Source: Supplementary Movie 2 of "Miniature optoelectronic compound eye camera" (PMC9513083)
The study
The authors laser-print a polymer compound eye about 400 µm wide, made of small lenses (ommatidia) with a logarithmic profile, and fix it on a flat commercial CMOS chip. They test it as a camera, including on a microfluidic chip.

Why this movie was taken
It is the on-chip demonstration with a living microorganism. A green Paramecium carrying symbiotic algae (species not given) is held in a reservoir under the camera. Left panel: the camera's view, an array of round lens images, each seeing the scene from a slightly different angle; no fluorescent marker is described and the paper does not explain the red tint. Middle: reconstructed XY position in µm, with a drawn Paramecium icon; the imaging field has a 150 µm radius. Right: reconstructed XYZ track, X and Y in µm, Z in mm; the full track is already drawn in the first frame, and the blue marker is probably the current position. The middle and right panels are computed graphics, not images. Reconstruction runs at 24 frames per second; the paper mentions a 5 s trajectory, but no clock is printed and playback speed is not stated.

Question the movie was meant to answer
Can the position of a swimming cell be followed in three dimensions from this camera's images, and what path does it take?

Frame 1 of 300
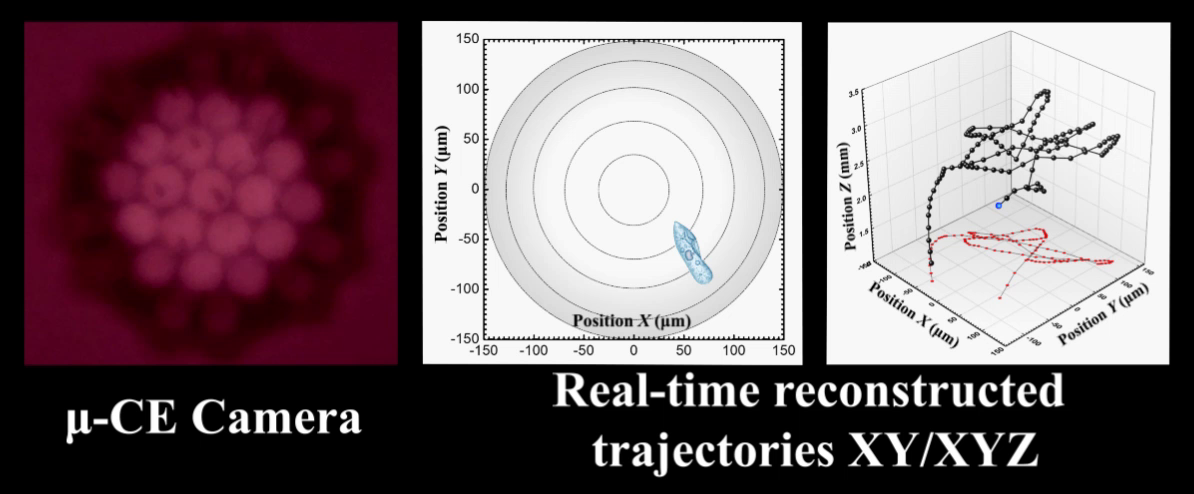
The organism is a single ciliate, a green Paramecium that houses algae in its cytoplasm. In such partnerships the algae typically supply photosynthetic sugars, while the host carries them into suitable light (PMC8208649). Paramecium swims with thousands of cilia beating in coordinated waves, which push it forward along a helical path as it rolls. Membrane voltage steers it: from other work, a bump on the anterior end opens calcium channels in the ciliary membrane, the cilia reverse their beat, and the cell backs up, pivots and sets off in a new direction. The experiment asks whether that wandering can be followed in depth as well as sideways, using the differing views through neighbouring lenses.

At the start, the reconstruction places the cell off-centre, near X 60 and Y −65 µm. The cell itself is probably the small dark mark repeated in more than a dozen lens images, where it blocks light. Each mark is elongated and all lie the same way, so they show the body's long axis, though not which end is the front; cilia and algae are not resolved. The pre-drawn track bends sharply and loops, suggesting repeated turns, and spans millimetres in depth but only a few hundred micrometres sideways, so its plotted shape understates depth travel. One frame cannot show swimming, and the drawn icon is not itself a measurement of posture.

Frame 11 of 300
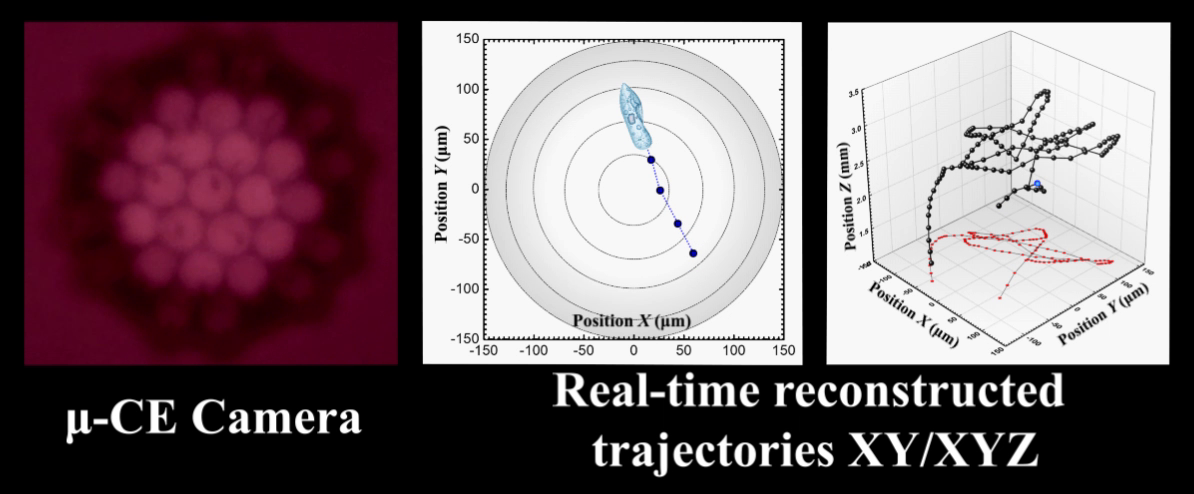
The Paramecium makes a steady, nearly straight run across the field, as expected when its cilia sustain their forward power stroke. Its body axis stays within about 20° of its line of travel while the dark marks slide smoothly across the lens images, so this is real movement with no reversal or pivot. The reconstruction carries it about 145 µm, from near X 60, Y −65 to about X 2, Y 72 µm. The path and body axis both bend slightly toward the Y axis; that could be part of a helical swim, but the run is too short to show a full turn of a helix.

Four position updates cover this distance in steps of 30 to 45 µm, or about 0.9 mm/s at 24 updates per second. The cell's own marks shift less, closer to 0.6 mm/s, so the plotted start may be exaggerated. Either value suits forward swimming, measured elsewhere at about 0.5 mm/s (PMC9946239) to 1 mm/s (PMC8208649). Membrane calcium channels are therefore probably mostly closed. Computed Z falls by roughly 0.3 mm, with some uncertainty from the perspective plot.

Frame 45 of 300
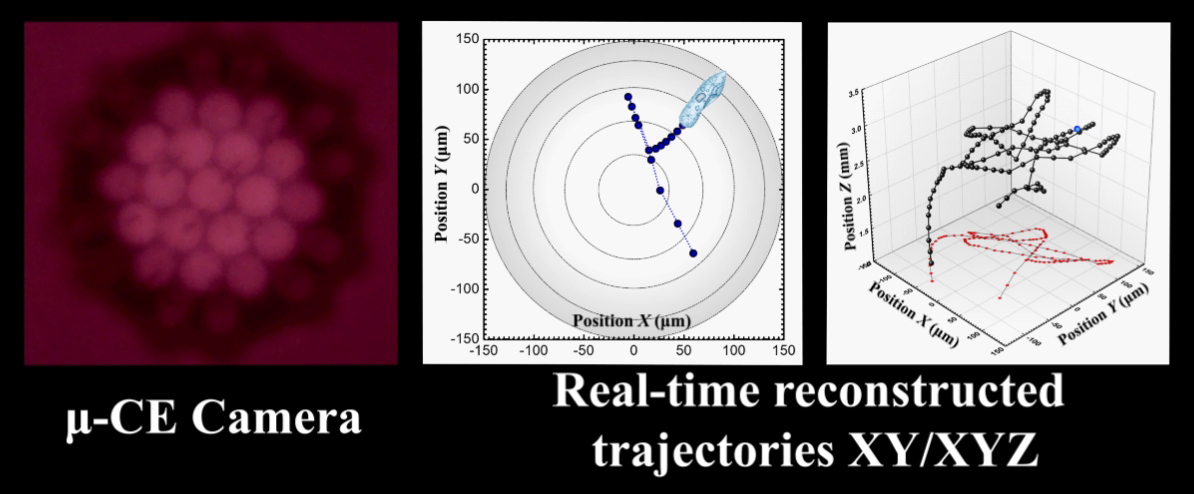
The Paramecium stops, backs up while pivoting and leaves on a new heading: a full avoiding reaction. It reaches about X −5, Y 93 µm, then returns some 55 µm along almost the same line within about 0.1 s. Through the stop and retreat its body axis swings only about 40° and its outline never becomes end-on. A cell that had turned round to swim forward would have had to swing close to 180°, so it was probably moving tail-first. The axis then rotates some 30° further, until it lies near the new course toward X 70, Y 95 µm.

The short retreat suits spontaneous avoiding reactions measured elsewhere, with 156 ± 81 ms of backward swimming (PMC9946239). Probably a calcium-driven depolarization reversed the ciliary beat; in that work posterior cilia recover before anterior ones, which fits the pivot. No obstacle is visible, so the trigger is unknown.

The new run starts slowly, near 0.1 mm/s sideways, and builds to about 0.3. Around the turn computed Z leaps by about 0.8 mm in roughly 0.2 s, several times faster than ordinary swimming and with no matching step in the spacing of the repeated images, so it is probably mostly depth error.

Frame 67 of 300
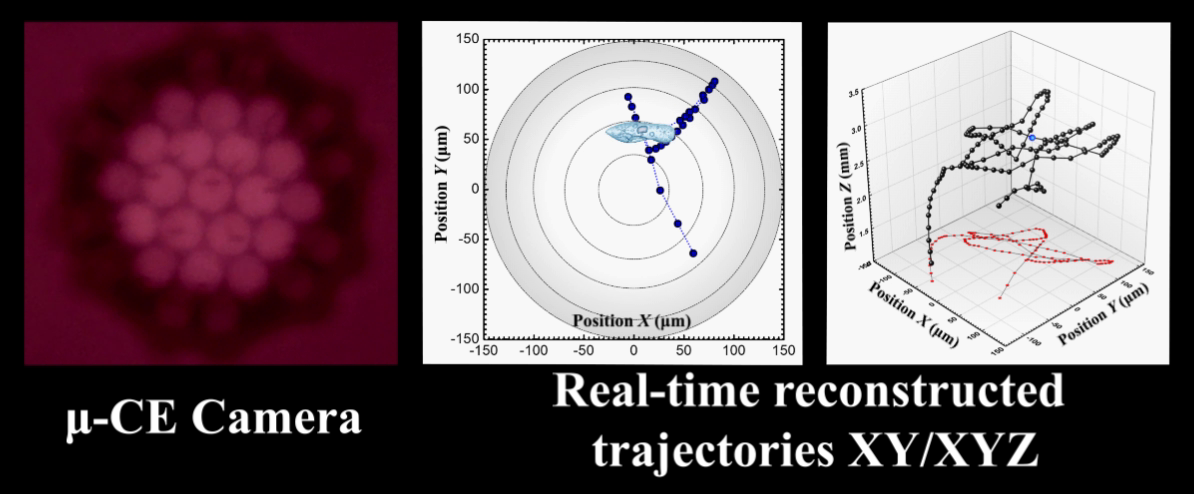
The Paramecium makes a second avoiding reaction, this time tipping end-on as it turns. It runs outward to about X 80, Y 108 µm, then slides back along its own path. For the first 0.07 s or so of the retreat its body axis does not change, so it is probably swimming backward, at about 0.2–0.3 mm/s. Its outline in the lens images then shortens until nearly round, showing the body tipped along the line of sight. It lengthens again about 30° from the old axis as the cell swings onto a new course past X 5, Y 57.

In other work, reversed cilia drive the retreat and the cell pivots as ciliary calcium falls and different regions recover their forward beat (PMC9946239). Plotted positions bunch near X 55, Y 80, but the marks keep moving at about 0.25 mm/s, so there was no real pause. The departure reaches about 0.5 mm/s. That suggests forward swimming, although the end-on moment hides which end leads.

The turn lies near the edge of the imaging field, but that is an optical limit and no wall is visible. Two such reactions about half a second apart are closer than the roughly 0.2 per second seen spontaneously elsewhere (PMC9946239), so the cell may be stimulated or unusually excitable.

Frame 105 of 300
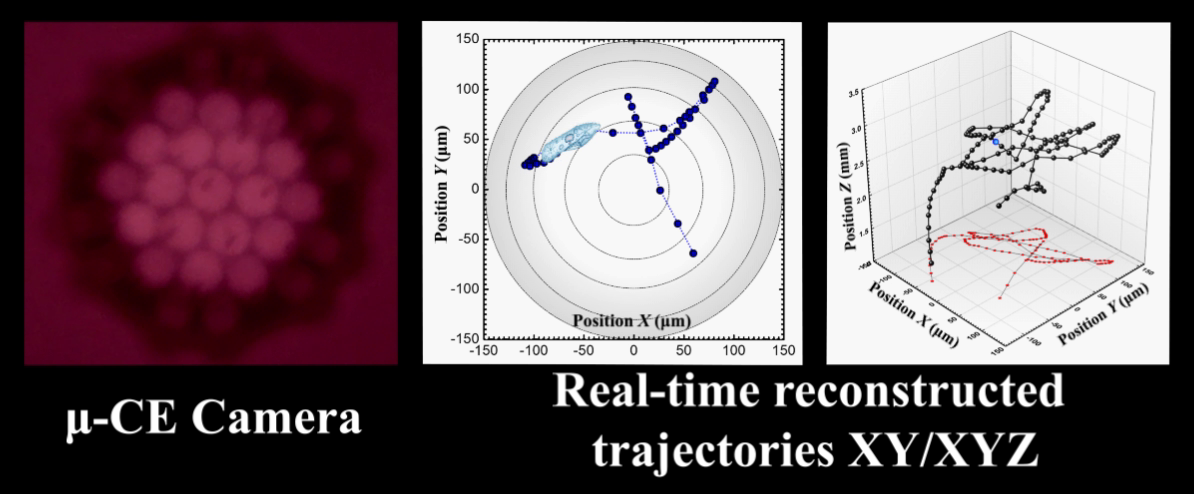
The Paramecium makes its third turnaround by stalling and tipping end-on. It first runs roughly 110 µm away from the centre at about 0.5 mm/s sideways, so forward ciliary beating has probably regained strength. Near X −105, Y 27 µm it halts for about 0.2 s with no clear retreat. Early in the halt its axis holds steady; its outline then shortens from about one and a half times longer than wide to nearly round, and lengthens again along an axis some 30° from the old one. The body has therefore swung through the line of sight.

It leaves back along its path to about X −62, Y 46, building from 0.1 to nearly 0.3 mm/s, with its body within about 20–30° of its course. That is most simply forward swimming after a turn through depth, although the two ends cannot be told apart, so tail-first movement is not excluded. In other work a weak depolarization can stop and reorient the cell without backward swimming (PMC8208649).

Computed Z changes by only about 0.1 mm during the stall, as expected if the cell is pivoting in place. This turn lies on the opposite side from the second, which makes a single fixed obstacle unlikely.

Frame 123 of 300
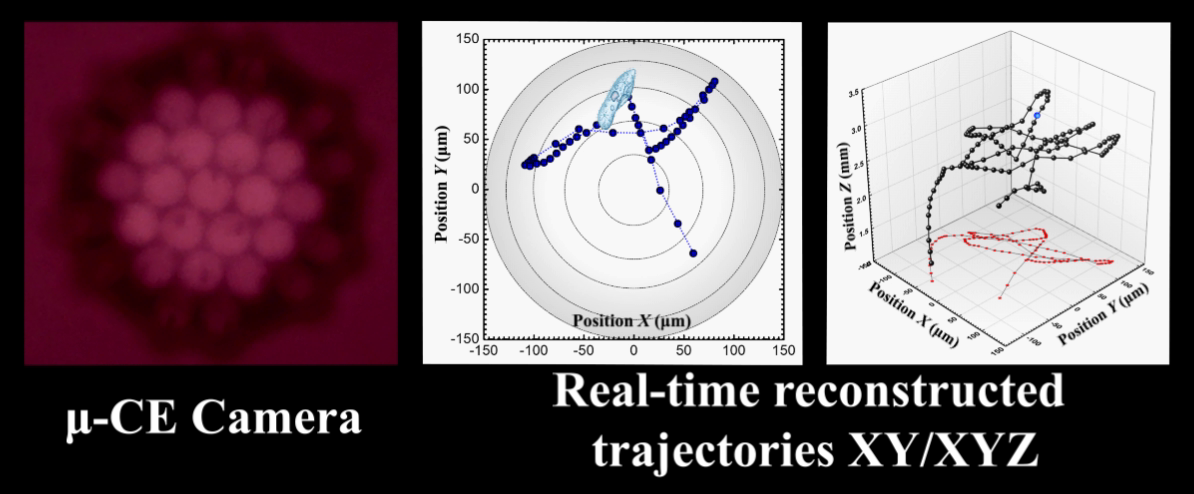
The Paramecium swims on from its third turnaround and bends smoothly onto a new heading, probably with its cilia beating forward. Its position goes from about X −62, Y 46 to X −17, Y 90 µm, curving from the X direction toward Y. Its body axis turns with the path, by about 20°, and stays within roughly 15° of it, as expected for a cell steering while it swims; this supports a head-first exit from the turn. The arc could be part of a wide helical swim.

Computed Z dips by about 0.2 mm, then rises by roughly 0.7 mm in 0.2 s, while plotted sideways steps shorten to a few micrometres. The dark marks nevertheless keep shifting at about 0.25–0.4 mm/s, so the cell is not slowing. A cell moving in depth ten times faster than sideways should appear almost end-on. Its outline shortens only modestly, which fits a partial tilt. The implied 3 mm/s or more in depth is also faster than ordinary Paramecium cruising at about 1 mm/s (PMC8208649), so the depth change is probably real in part but overestimated.

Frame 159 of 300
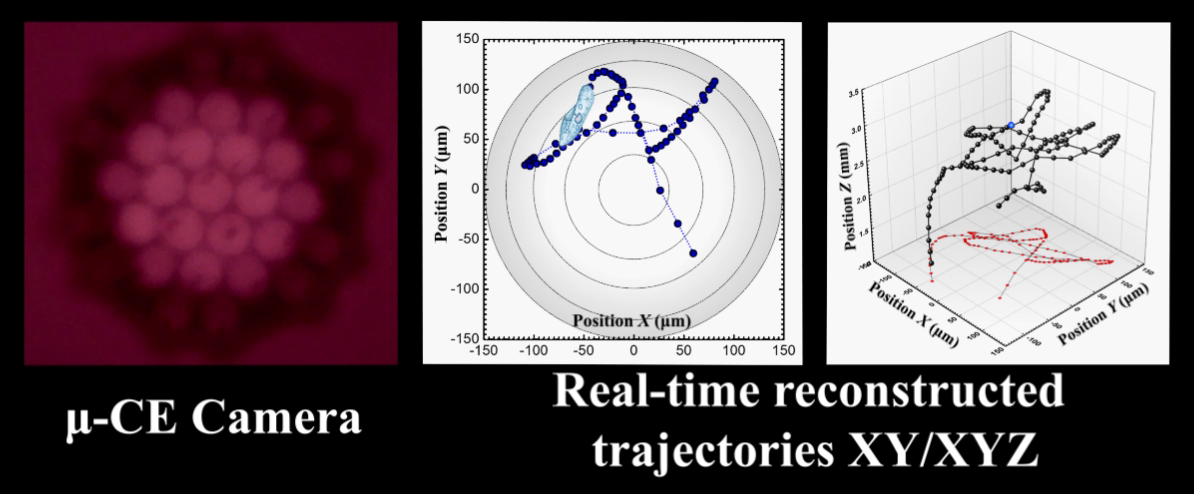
The Paramecium nearly halts, pivots by about 150° almost on the spot and swims off the way it came: a gentle avoiding reaction rather than a steered U-turn. For about 0.2 s its position drifts only some 10–15 µm around X −12, Y 107, while computed Z sits at its peak. Its body axis swings continuously through the turn in about 0.4 s, with the outline elongated throughout, so the cell rotates in the plane of view and does not tip end-on. As the pivot starts, the marks drift slightly back from the leading end, perhaps a brief weak ciliary reversal.

The cell then passes a crest near Y 118 µm and reaches about X −58, Y 74, gaining speed from about 0.1 to 0.4 mm/s as its body lines up with its new course. In other work a weak stimulus makes the anterior end swing round with little or no backward swimming, a graded form of the avoiding reaction (PMC8208649). A wide helical swim with steady forward beating would not explain a pivot at near standstill.

Computed Z falls by roughly 0.5 mm on the way out, again steep for a cell seen mostly side-on.

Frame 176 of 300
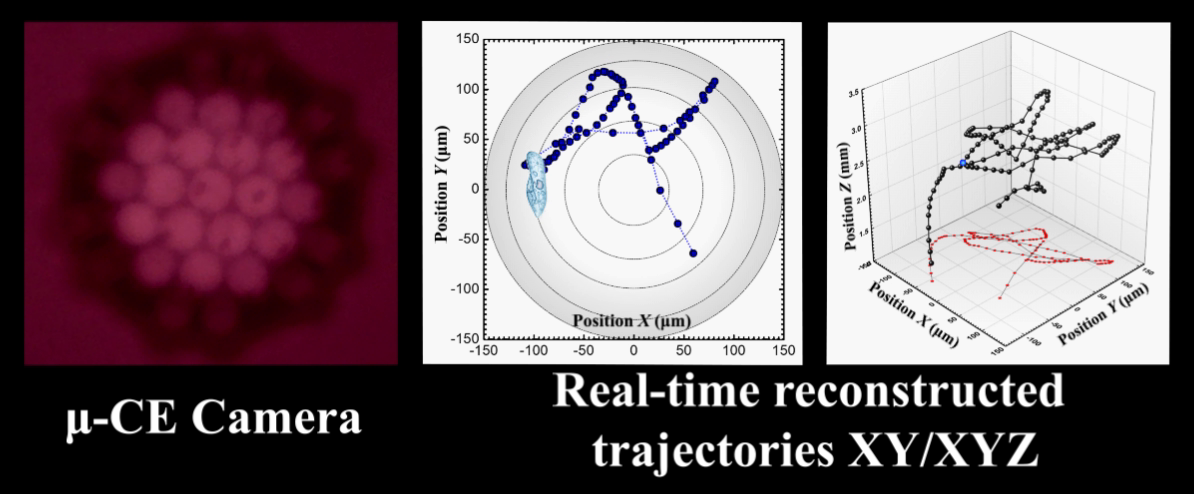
The Paramecium runs outward from its turn, then gradually loses speed, probably with its cilia beating forward but less strongly. Its reconstructed position goes from about X −58, Y 74 to X −96, Y 8 µm without a retreat. Its body axis stays within roughly 25° of the course, as expected for head-first swimming.

The marks in the lens images slow from about 0.45 to 0.15 mm/s, and plotted steps shrink from 10–20 µm to about 6–9. Computed Z falls by roughly 0.45 mm, yet the cell's outline stays equally elongated. Steeper pitching is therefore not needed to explain the slowing; a weakening ciliary beat, as at the start of a mild depolarization, fits better. Slight wobble of the path could come from helical swimming.

The cell passes within about 20 µm sideways of its third turnaround without reversing there, but it is already slowing and sits roughly 0.3 mm lower in computed Z, so the pass neither supports nor excludes a local trigger on this side.

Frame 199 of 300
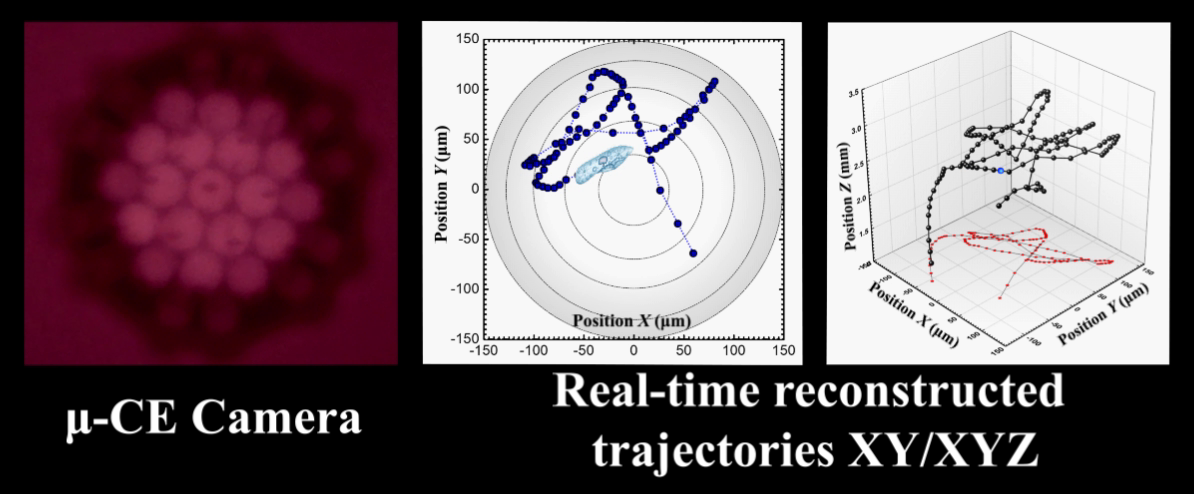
The Paramecium almost stops, pivots by about 130° and accelerates back toward the centre of the field, a weak avoiding reaction. Near X −95, Y 5 µm it drifts at only about 0.1 mm/s while its body axis swings continuously through the turn in under 0.4 s. Its outline stays elongated, so the pivot is in the plane of view, not a tip through depth. It begins to drift inward while its leading end is still swinging past the outward and sideways directions, so the cilia may briefly have pushed it sideways or slightly backward. Once the body is nearly aligned with the new course, it speeds up to about 0.3 mm/s and reaches roughly X −32, Y 26.

Computed Z stays nearly level, so steep swimming does not explain the slowing. In other work, a small depolarization reorients the cell without full backward swimming (PMC8208649), and the forward beat recovers as ciliary calcium is cleared.

This turn lies about 25 µm sideways from the third, so an unseen boundary or stimulus on that side is possible.

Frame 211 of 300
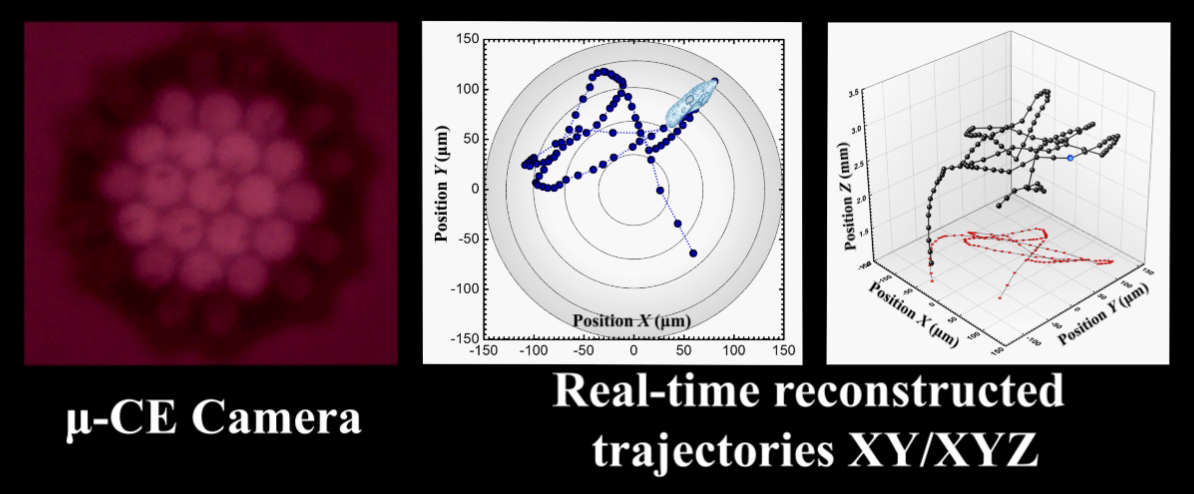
The Paramecium sustains a run across the field, as expected when its cilia keep beating forward after the weak turn. It travels about 105 µm, from near X −32, Y 26 to X 56, Y 84 µm, bending gently with no stall or retreat. Its body lies within about 20° of its course, and the dark marks move to different lens images, so the run is real and probably head-first.

The marks speed up from about 0.3 to 0.5 mm/s, a gradual recovery to the forward speeds measured in other work (median 0.47 mm/s, PMC9946239). Ciliary calcium is probably being cleared, restoring a stronger beat. The outline shows no clear end-on phase, so tipping is not needed to explain the change in speed.

Computed Z rises perhaps 0.3 mm, unevenly, again steep for a cell seen side-on. The cell now approaches the sideways location of its second turnaround, so another reversal there would strengthen the case for a local trigger.

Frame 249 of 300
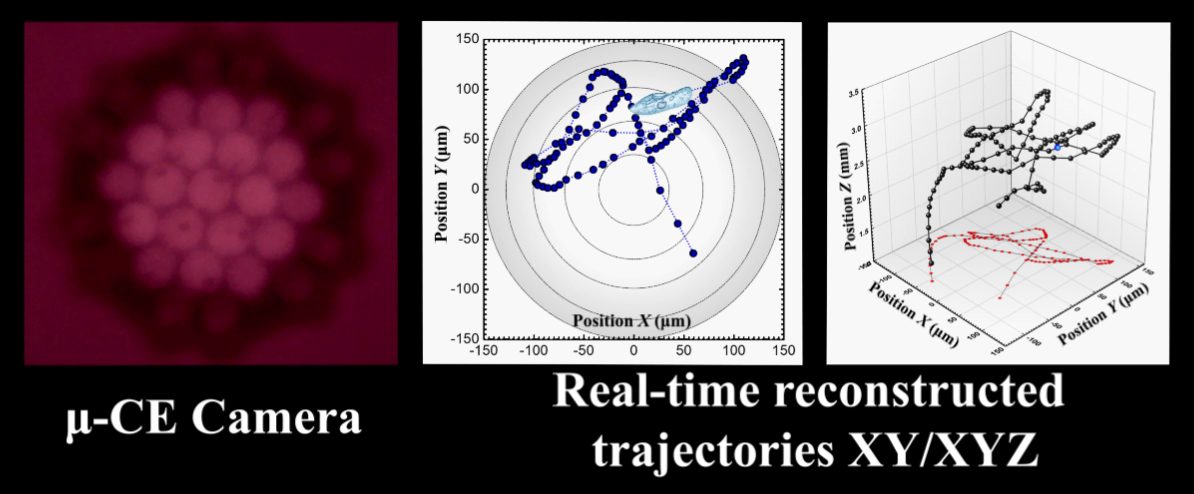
The Paramecium runs out, stops, swims backward and swings through about 160° before heading back toward the centre: another full avoiding reaction, about as clear as the first. It decelerates from about 0.5 mm/s to a stop near X 112, Y 128 µm. For roughly 0.2 s it then retreats while its body axis remains within about 30° of the line of retreat and its leading end still points broadly outward, so it is probably moving tail-first. The marks shift about 40 µm in this phase, although the plotted positions bunch within about 15 µm. The body rotates on until it lines up with the return course. Calcium entry probably reversed the beat, and the pivot came as forward beating returned region by region.

Recovery is gradual: the marks speed up smoothly from about 0.2 to 0.45 mm/s. The plotted jump of some 60 µm, from near X 100, Y 110 to X 41, Y 95, looks like a missing position and not a burst.

The cell passed its second turnaround by about 35 µm before turning, so a trigger fixed at that spot is not supported, though a broader stimulus or boundary on this side could be. The turning point plots outside the 150 µm field, where localization is probably least reliable.

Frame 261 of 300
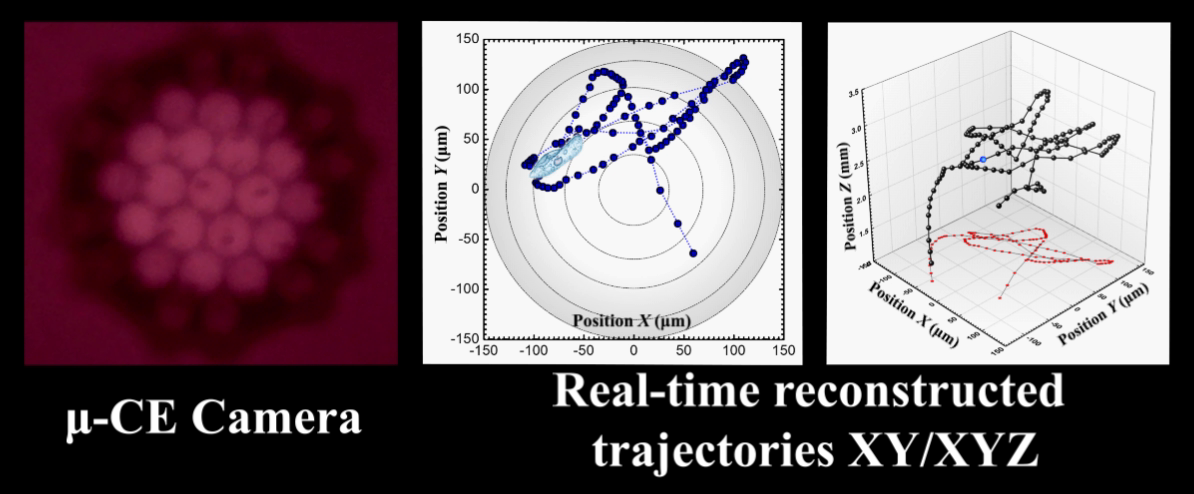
The Paramecium sustains a run back across the field, probably with its cilia beating forward. It travels about 120 µm, from near X 31, Y 87 to X −75, Y 34 µm, curving gently without stalling or retreating. Its body axis stays within about 20° of its course while the dark marks shift between lens images.

The marks speed up from about 0.45 to 0.65 mm/s and hold that pace, so ciliary beating strengthens through the run. This is among the cell's fastest sideways swimming so far, within the range measured for forward swimming elsewhere (0.52 ± 0.29 mm/s, PMC9946239). Plotted steps are uneven, which probably reflects localization and not jerky swimming, because the marks move evenly.

Computed Z falls about 0.35 mm. The outline is a little less elongated than on earlier runs but never end-on, so a moderate tilt is possible.

The cell now nears the sideways site of its third turnaround and later weak turn, so its next response will test for a boundary or stimulus there.

